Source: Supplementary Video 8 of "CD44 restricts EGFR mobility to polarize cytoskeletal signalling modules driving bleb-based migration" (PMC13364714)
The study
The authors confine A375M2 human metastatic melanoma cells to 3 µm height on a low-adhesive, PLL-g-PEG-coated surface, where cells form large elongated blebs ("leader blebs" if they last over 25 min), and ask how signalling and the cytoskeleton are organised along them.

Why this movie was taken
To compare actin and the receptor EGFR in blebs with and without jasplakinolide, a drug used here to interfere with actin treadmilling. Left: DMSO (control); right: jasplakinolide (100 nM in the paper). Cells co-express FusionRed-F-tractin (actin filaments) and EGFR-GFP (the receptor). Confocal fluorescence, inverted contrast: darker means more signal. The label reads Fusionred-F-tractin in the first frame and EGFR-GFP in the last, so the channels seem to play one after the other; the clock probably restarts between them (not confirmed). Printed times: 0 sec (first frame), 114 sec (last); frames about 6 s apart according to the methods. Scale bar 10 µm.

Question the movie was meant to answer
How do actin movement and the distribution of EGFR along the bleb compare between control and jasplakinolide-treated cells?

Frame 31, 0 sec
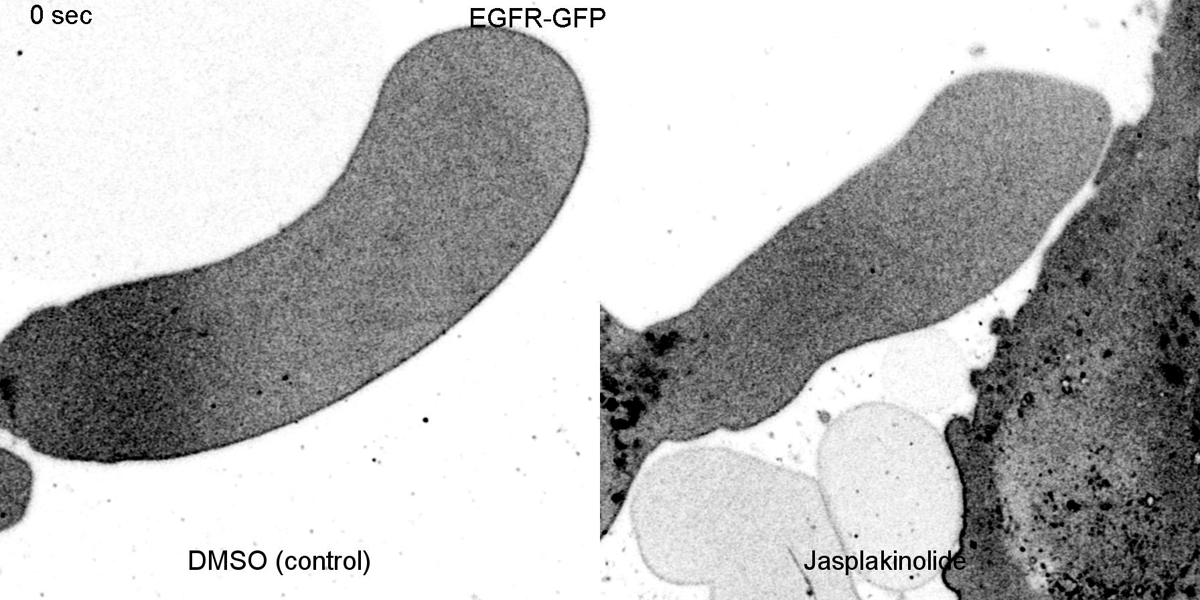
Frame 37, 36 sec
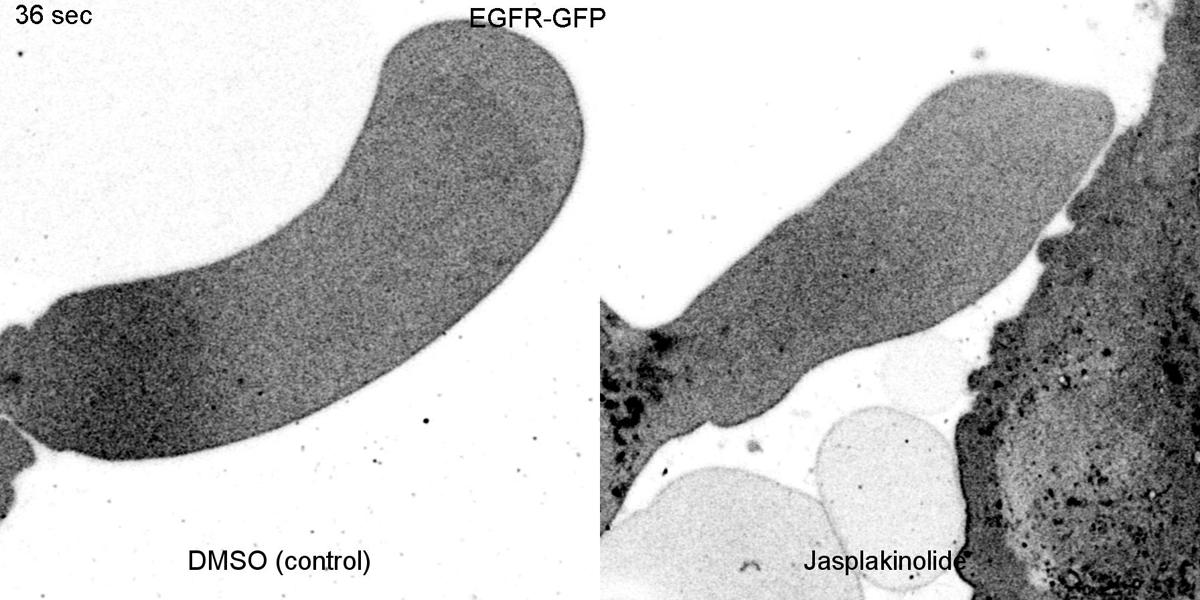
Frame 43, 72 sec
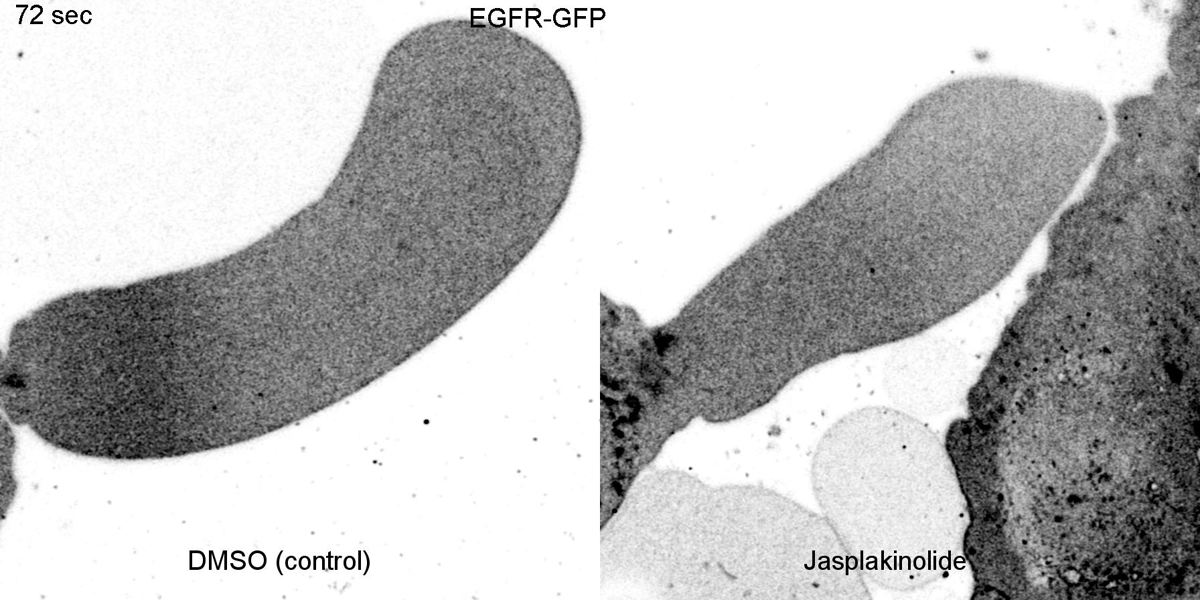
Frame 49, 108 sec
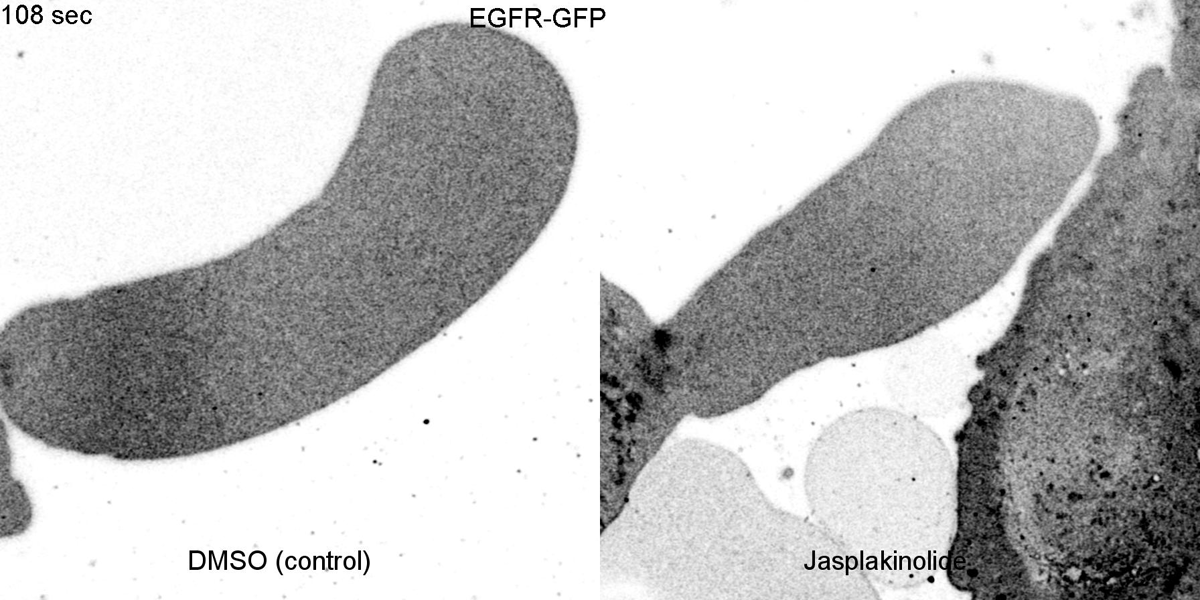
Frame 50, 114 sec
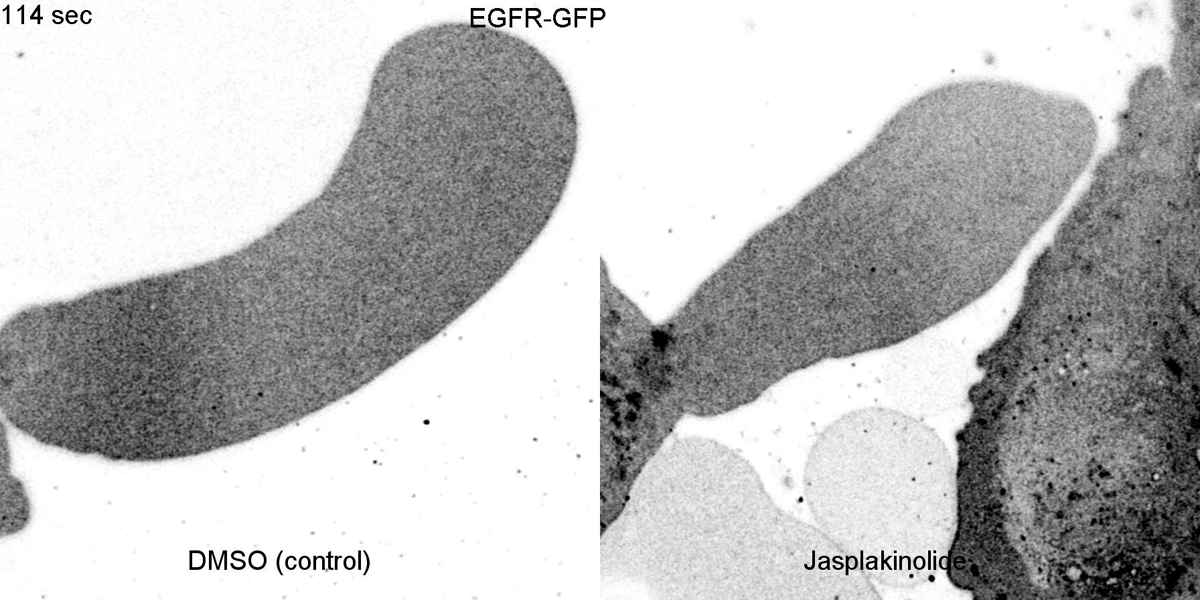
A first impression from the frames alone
The EGFR step stands still over a flowing cortex and has the wrong shape for uniform drag plus diffusion. The receptor edge holds position to within a few tenths of a micrometre while the cortex in the actin pass moves about 11 µm. With uniform rearward drag, diffusion and a closed neck, the steady profile should rise smoothly to a maximum at the neck. Instead the control has a flat distal plateau, a fall over about 5 µm, a crest about 10 µm from the neck and a slightly paler neck. Drag, mobility or membrane amount must therefore change with position, for example through a proximal zone where receptor binds, is confined or sits in extra membrane folds. A stationary boundary with no visible actin edge beneath it is not explained by the background.

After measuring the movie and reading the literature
Receptor edge stays put above flowing actin
In one control bleb of a confined cancer cell, the growth-factor receptor is crowded in a rear zone whose edge stays within about 1 µm while the actin beneath streams backwards about 11 µm, and the source paper already explains such rear crowding by receptors being held back there.

What cannot be tested comes first. The cause of the receptor edge is untested in this bleb: there is no membrane marker, bleaching spot, CD44 label or receptor track, and receptor drift could not be read from the movie. The full finding, an edge that stays still over a flowing cortex, was measurable in one bleb only.

When a melanoma cell is squeezed thin it pushes out one long bleb, and EGFR gathers at its rear. In the control bleb the receptor zone ends at an edge that stays at 13.1-14.5 µm in 20 of 20 frames, while actin features travel about 11 µm through that place at about 6 µm per minute. The front is a flat plateau, with a crest near 9 µm and a paler neck. So the core observation stands for this bleb.

Several measurements go against the reader's wording. The edge is known to about 1 µm, not a few tenths, and the fall takes 8-9 µm rather than 5. The pattern is not steady: the crest's excess halves in 114 s while the plateau holds, and the outline softens, so focus or bleaching may contribute. Filament order does change near the edge, though gradually.

Elsewhere, an EGFR edge was found in 3 of 3 fitted blebs (Videos 9, 11 and 12 control) and held position to about 1 µm, but its width changed in all three. It was missing in the single CD44-knockdown bleb and, by eye, with the CAAX marker. CD44-GFP in one cell has a clear edge, but that edge moves several micrometres over minutes. These movies carry no actin.

The reader's inference is partly right. Uniform drag against a closed neck would give a smooth rise to the neck, but it is a weak null, because receptor enters through the neck and net movement is tipward. A zone of confined receptor, the reader's first suggestion, is the paper's own conclusion: jasplakinolide nearly stops flow without a significant change in EGFR polarity, FRAP is slower at the base, lipid-anchored markers are even, and CD44 or ezrin/moesin loss flattens the gradient. Membrane folds are disfavoured but not excluded here.

So this is a sound reading of something already explained in print. What I did not find there is the edge's position, width and fading over time. One loose end, an inference: if corrals sit on the meshwork and the meshwork flows through the edge, something must hold the edge. At the paper's measured diffusion, 114 s of persistence is weak evidence on its own. Two-colour CD44 and actin imaging with receptor tracking would test it.

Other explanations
1. Uniform drag + diffusion + closed neck: unlikely alone (about 3%). Its monotone rise does not match the crest (inference), but it is a weak null: receptor re-enters a bleached bleb (k = 0.0167/s) and bleach stripes move tipward.
2. Position-dependent flow: the paper's model gives an off-neck peak, so the crest alone does not need binding. Against it: in this bleb flow is near uniform from 7 to 41 µm and only slightly slower at 5 µm, and jasplakinolide does not abolish polarity. About 7% as main cause.
3. Extra membrane or folds: even CAAX and GPI in other blebs argue against. No marker in this bleb, so not excluded; about 6%.
4. Old bleach field or shading: edge looks nearly vertical in the upper half, but slants away below (columns 191-208 to about 265), and recurs at other angles elsewhere. About 2%.
5. Slow relaxation of an earlier gradient: with D = 0.023 µm²/s diffusion spreads about 2.3 µm in 114 s, adding about 2 µm to an 8.5 µm edge (inference). The fading crest fits; the unchanged plateau and no broadening do not clearly. About 7%.

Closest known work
Nearest, and the only paper opened: PMC13364714 (source). Same movie, cells and proposed mechanism. Left as new: only the edge's position, width and fading over 114 s in one bleb beside the measured actin flow.
Seen as abstract openings only, not opened:
PMC7548125: CD44-spectrin 'picket fence' alters bystander membrane molecules in endothelium; same kind of mechanism, no bleb.
PMC10238861: PAR proteins carried by cortical flow in the worm zygote; contrast case.
PMC8253594: cortical flow and cofilin-1 at leader-bleb necks; no receptor in the part shown.
PMC11802916: moesin and rear cortical actin in fly macrophages.
Six searches found no paper on a stationary receptor edge in a bleb; this is a limited search.

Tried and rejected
- EGFR motion by patch correlation: r 0.14-0.17, noise; the same code gave 0.47-0.84 for actin.
- Outline width as a focus test: about 3 px everywhere, too coarse. Rim-to-face ratio falls proximally (1.20 to 1.06) and mid-bleb (1.33 to 1.12), so it does not separate focus from bleaching.
- Receptor leaking rear to front as cause of fading: needs an assumed uniform bleaching of roughly 10%. The jasplakinolide bleb fades everywhere (base 152 to 132, tip 118 to 97), so the DMSO pattern is unusual, but it is one cell. A neighbouring cell body did not fade (168 to 168).
- Not run: jasplakinolide actin speed (taken from the paper), and any fit of a drift-diffusion model.
- A check widths are rough: approximate colour-map inversion, hand-drawn lines, saturation near the base in Videos 9 and 13; the line in Video 12 control gave widths from 17 to 6 µm.

